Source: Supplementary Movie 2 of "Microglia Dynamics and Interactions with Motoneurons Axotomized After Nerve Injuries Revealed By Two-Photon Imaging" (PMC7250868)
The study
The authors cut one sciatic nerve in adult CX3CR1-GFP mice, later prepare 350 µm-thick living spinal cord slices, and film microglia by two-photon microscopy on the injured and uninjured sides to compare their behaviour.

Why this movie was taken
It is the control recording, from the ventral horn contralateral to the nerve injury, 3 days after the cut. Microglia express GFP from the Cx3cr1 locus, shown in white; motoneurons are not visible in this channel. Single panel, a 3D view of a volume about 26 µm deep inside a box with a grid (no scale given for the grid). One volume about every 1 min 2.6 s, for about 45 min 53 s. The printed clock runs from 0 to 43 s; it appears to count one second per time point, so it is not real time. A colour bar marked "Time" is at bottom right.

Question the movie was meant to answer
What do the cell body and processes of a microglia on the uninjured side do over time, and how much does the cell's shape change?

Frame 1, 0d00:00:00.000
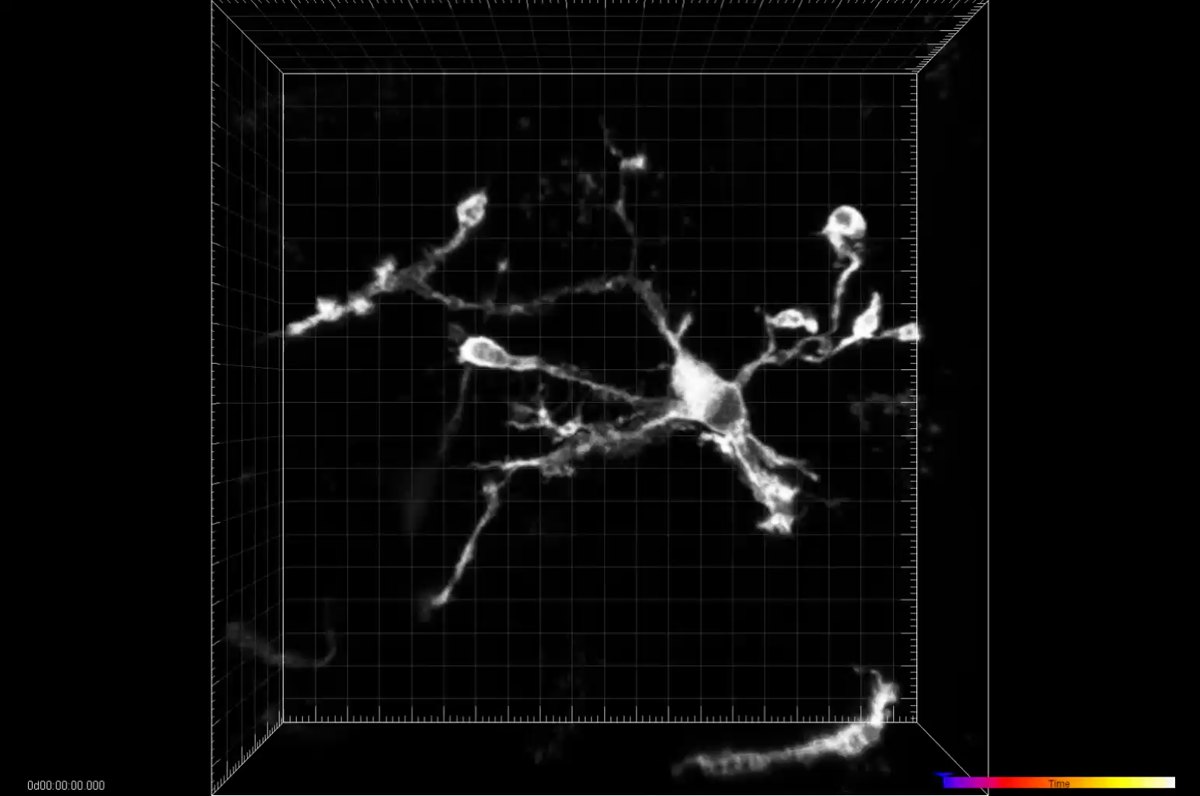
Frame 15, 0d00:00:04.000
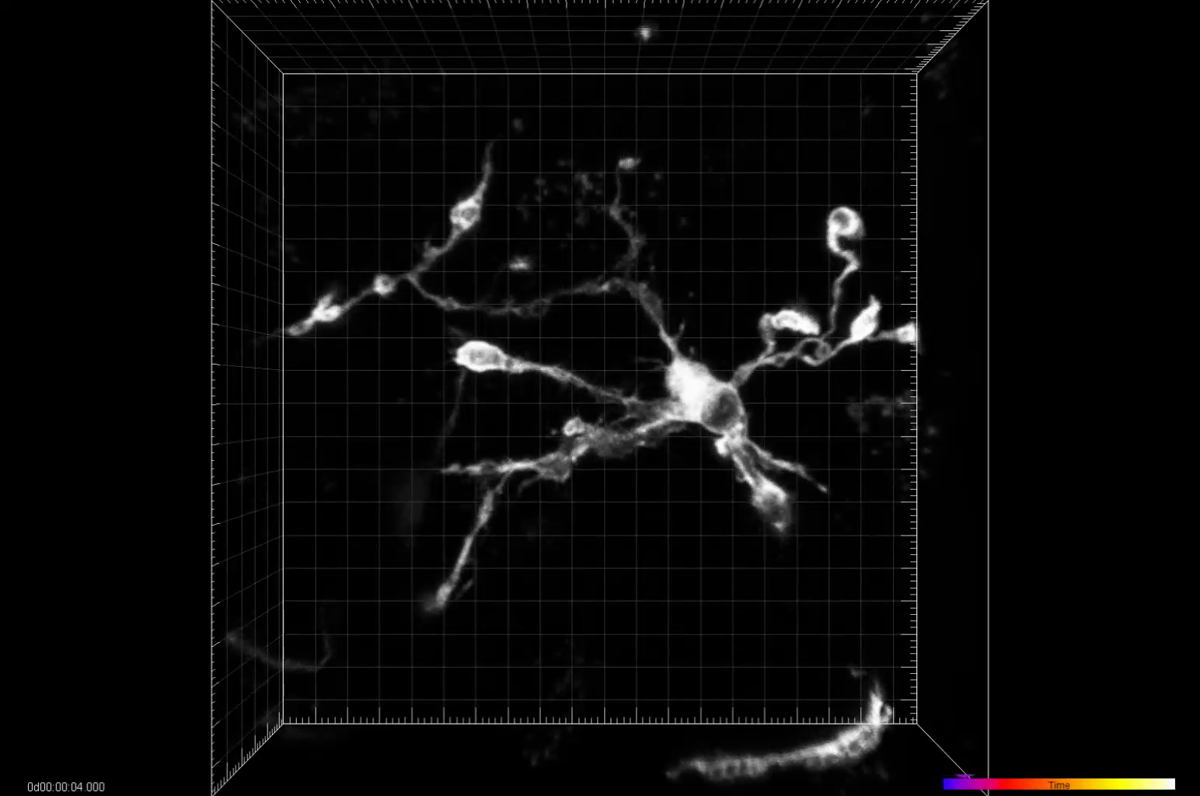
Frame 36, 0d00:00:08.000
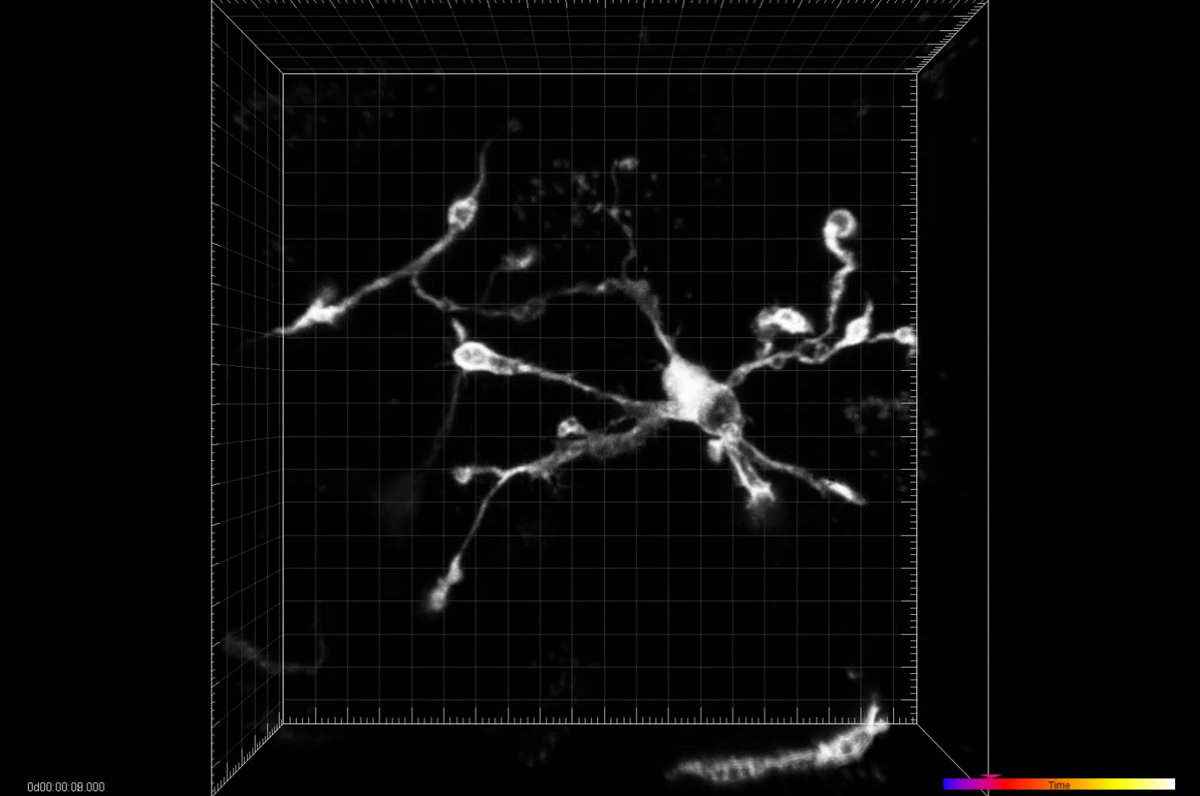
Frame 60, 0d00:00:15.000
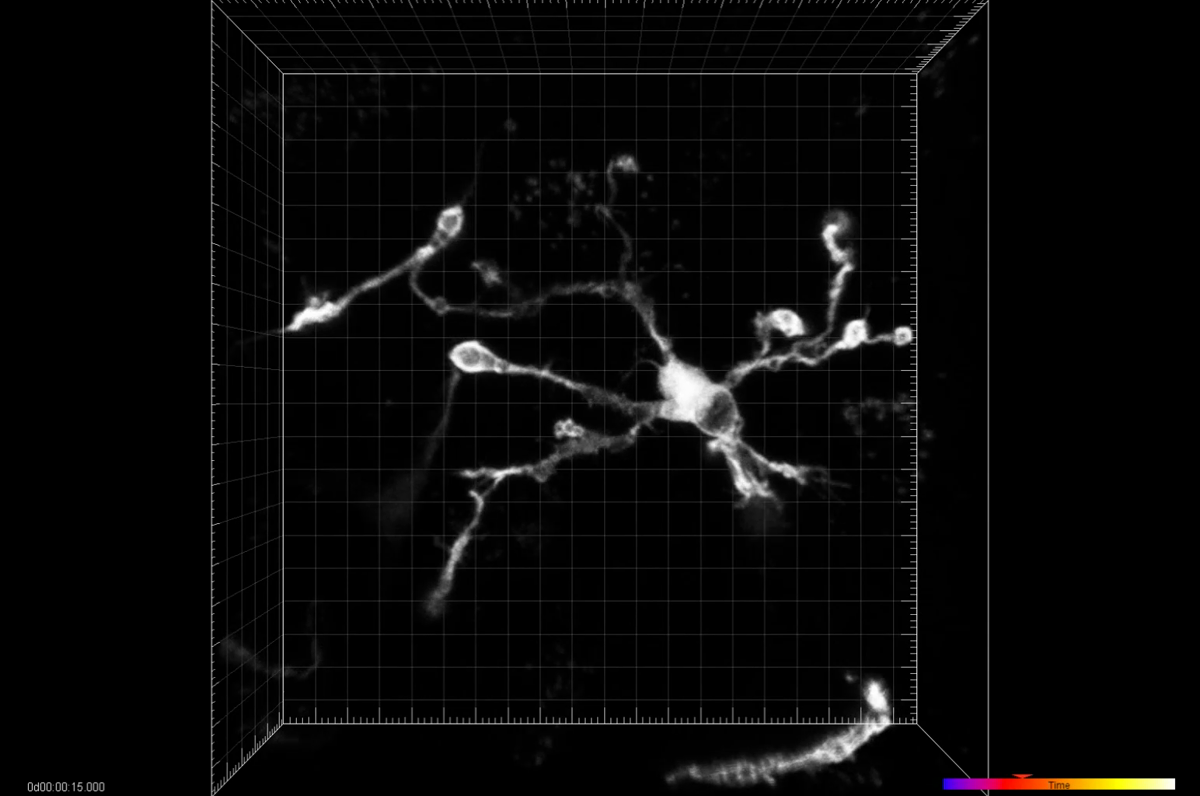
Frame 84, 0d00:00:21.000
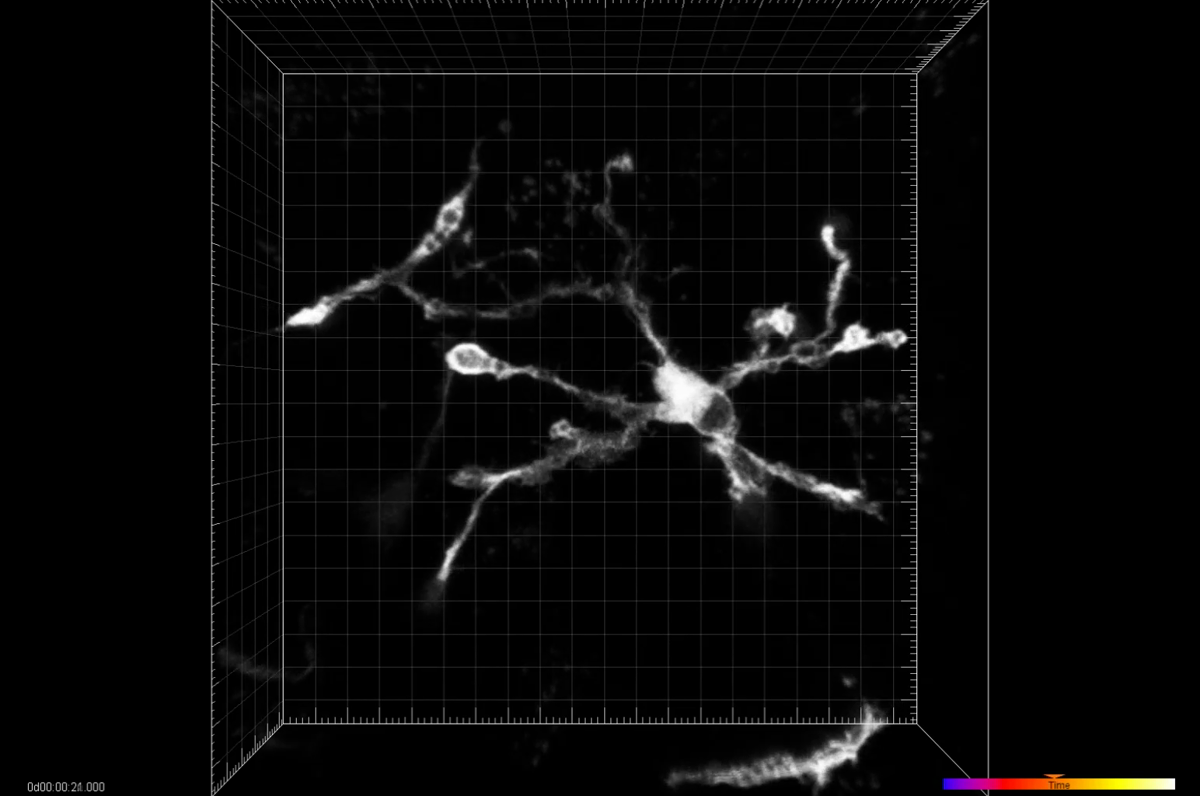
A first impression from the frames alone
A stationary field of puncta, framed by the microglia's branches, may mark an unlabelled neuron. Seen in frames: a cluster of small, dim, discrete spots stays in the same arrangement through the movie, while the process above the soma beside it remodels and finally ends in a hollow swelling at its edge. The horizontal branch passes below it. Established knowledge: ageing neurons, including motoneurons, accumulate autofluorescent lipofuscin granules that two-photon light excites. Inference: the spots could be lipofuscin in a motoneuron or other cell body, giving an accidental landmark for microglia-neuron contact in a channel where neurons are said to be invisible. Debris from slicing or granules in another phagocyte are alternatives.

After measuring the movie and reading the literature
Fixed granule cluster, perhaps inside an unlabelled cell
In one movie, a patch of about 20 dim dots keeps its pattern for 46 minutes beside a moving microglia; the dots may be naturally glowing granules in an unlabelled cell, possibly a neuron, but their identity is untested and nothing shows that the microglia targets them.

What the dots are could not be tested: there is one colour channel, no stain and no raw z-stack. Microglial framing could be tested in projection and came out against the idea.

What is seen is one patch of about 20 dim dots beside one surveying microglia, in one movie. It is real and keeps its arrangement through 44 volumes over about 46 minutes. Registered correlation is 0.80-0.98, and distances among eight dots vary by about 2%, though my centring window limits the variation measurable. It is not stationary on screen: it drifts 27 pixels across the fixed drawn grid while the soma drifts 23, so it belongs to the tissue and not to the rendering. Next to it, a microglial process extends, branches, retracts and ends as a hollow bulb. A fainter second patch at the right edge loses its pattern as it fades, so I claim no rigidity for it.

Five measured dots are about 1 um wide, and the main patch covers about 11 x 10 um. Lysosomal pigment held in one cell's cytoplasm would look like this; that is inference. The authors chose cells near labelled motoneurons in adult mice and used 920 nm light with sensitive detectors. In the two-colour movies, distinct white-channel granules appear in 2 of 5 tracer-labelled motoneurons, both in Movie 7. The third soma there, and those in Movies 6 and 8, do not show it clearly. In control Movie 6 the dim white signal follows the red tracer, as crosstalk would, although the authors say no red entered green. The patch is also smaller than those somas. I put an autofluorescent neuron at about 55% and a motoneuron at about 30%. Phagocyte granules, debris and sectioned processes remain.

Two extensions failed. The right patch looks like a ring round a nucleus, but its empty centre is no larger than chance gives, and the main patch has no hollow. Branches do not frame the patch: 43% of matched windows are at least as empty of bright processes. Contact in depth cannot be judged from a projection through 26 um, and dwell time was not measured.

The paper prints the dots in Figure 3c without comment, and neither the text passages nor the supplement mention them. The nearest paper opened shows autofluorescent granules inside living Cx3cr1-GFP microglia; neuronal and spinal autofluorescence are also known. What is left is an unremarked single example of a known kind. A red or spectral channel with ChAT or Nissl staining would settle identity; the original z-stack would settle contact.

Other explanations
1. Granules in another phagocyte, or autofluorescent microglial lysosomes: about 15%. For: published in young mice. Against: another microglia should be GFP-bright, and no such body surrounds the dots.
2. Slicing debris or GFP-bearing fragments: about 12%. For: bright white spheres lie outside labelled somas in Movie 7. Against: dim, grouped, and not rearranging; imaging was more than 50 um from the cut face.
3. Thin GFP-positive processes cut in projection: about 10%. Against: little change while neighbouring tips remodel. A 3D test was not possible.
4. Fast Blue in a labelled motoneuron: about 3%. Against: contralateral side; tracer was put in the LG muscle (left LG stated for CTb-555).
5. Rendering, compression or noise: about 2%. Against: drifts against a fixed drawn grid and is present in the authors' panels.
6. Something else: about 3%.
Microglial framing or targeting: came out against. The core region is at least as full of bright processes as 43% of 807 windows at matched distance (overlapping, so not independent), so it is not unusually empty. Depth contact and dwell time are untested.

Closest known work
Nearest, opened at keyword passages: PMC8973892. Autofluorescent granules in living Cx3cr1-GFP microglia by two-photon, restricted movement over 90 min. Same reporter and method; differs: granules lie inside microglia and were checked spectrally.
PMC10624656 (opened at passages): lipofuscin-like autofluorescence in microglia and, with age, neurons. Differs: fixed brain, confocal.
PMC4555451 (opened at passages): label-free two-photon signal in rodent spinal cord, attributed to microglia/macrophages. Differs: fixed, injured tissue.
PMC8351677 (opened): its lipofuscin is in muscle; not a match.
Abstracts only: PMC12348049 (lipofuscin in post-mortem human brain), PMC12157537/PMC12782555 (microglia on neuronal somas).
Left as new: only the unremarked presence of a non-rearranging puncta cluster outside the microglia in this one live spinal slice recording. I found no paper using such dots to locate unlabelled motoneurons, in a limited search.

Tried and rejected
- 'Stationary' on screen: rejected; it drifts 27 px with the tissue.
- Perinuclear ring: convincing by eye on the right, rejected against random placement in both clusters.
- 'Framed by branches': 43% of 807 matched windows are as empty or emptier; 29% of all 2,491 windows.
- Movie 7 dots as proof of motoneuron autofluorescence: rejected as proof. 2 of 3 somas there, 2 of 5 overall, and crosstalk or display saturation is possible. At matched red 90-130 the white signal is low in Movie 7 (about 1-10), about 11-13 in Movie 6 and 17 in Movie 8.
- Grid or compression artefact: rejected.
- Not run: spectrum, stain, raw z-stack, tip dwell time, null for the registration search.

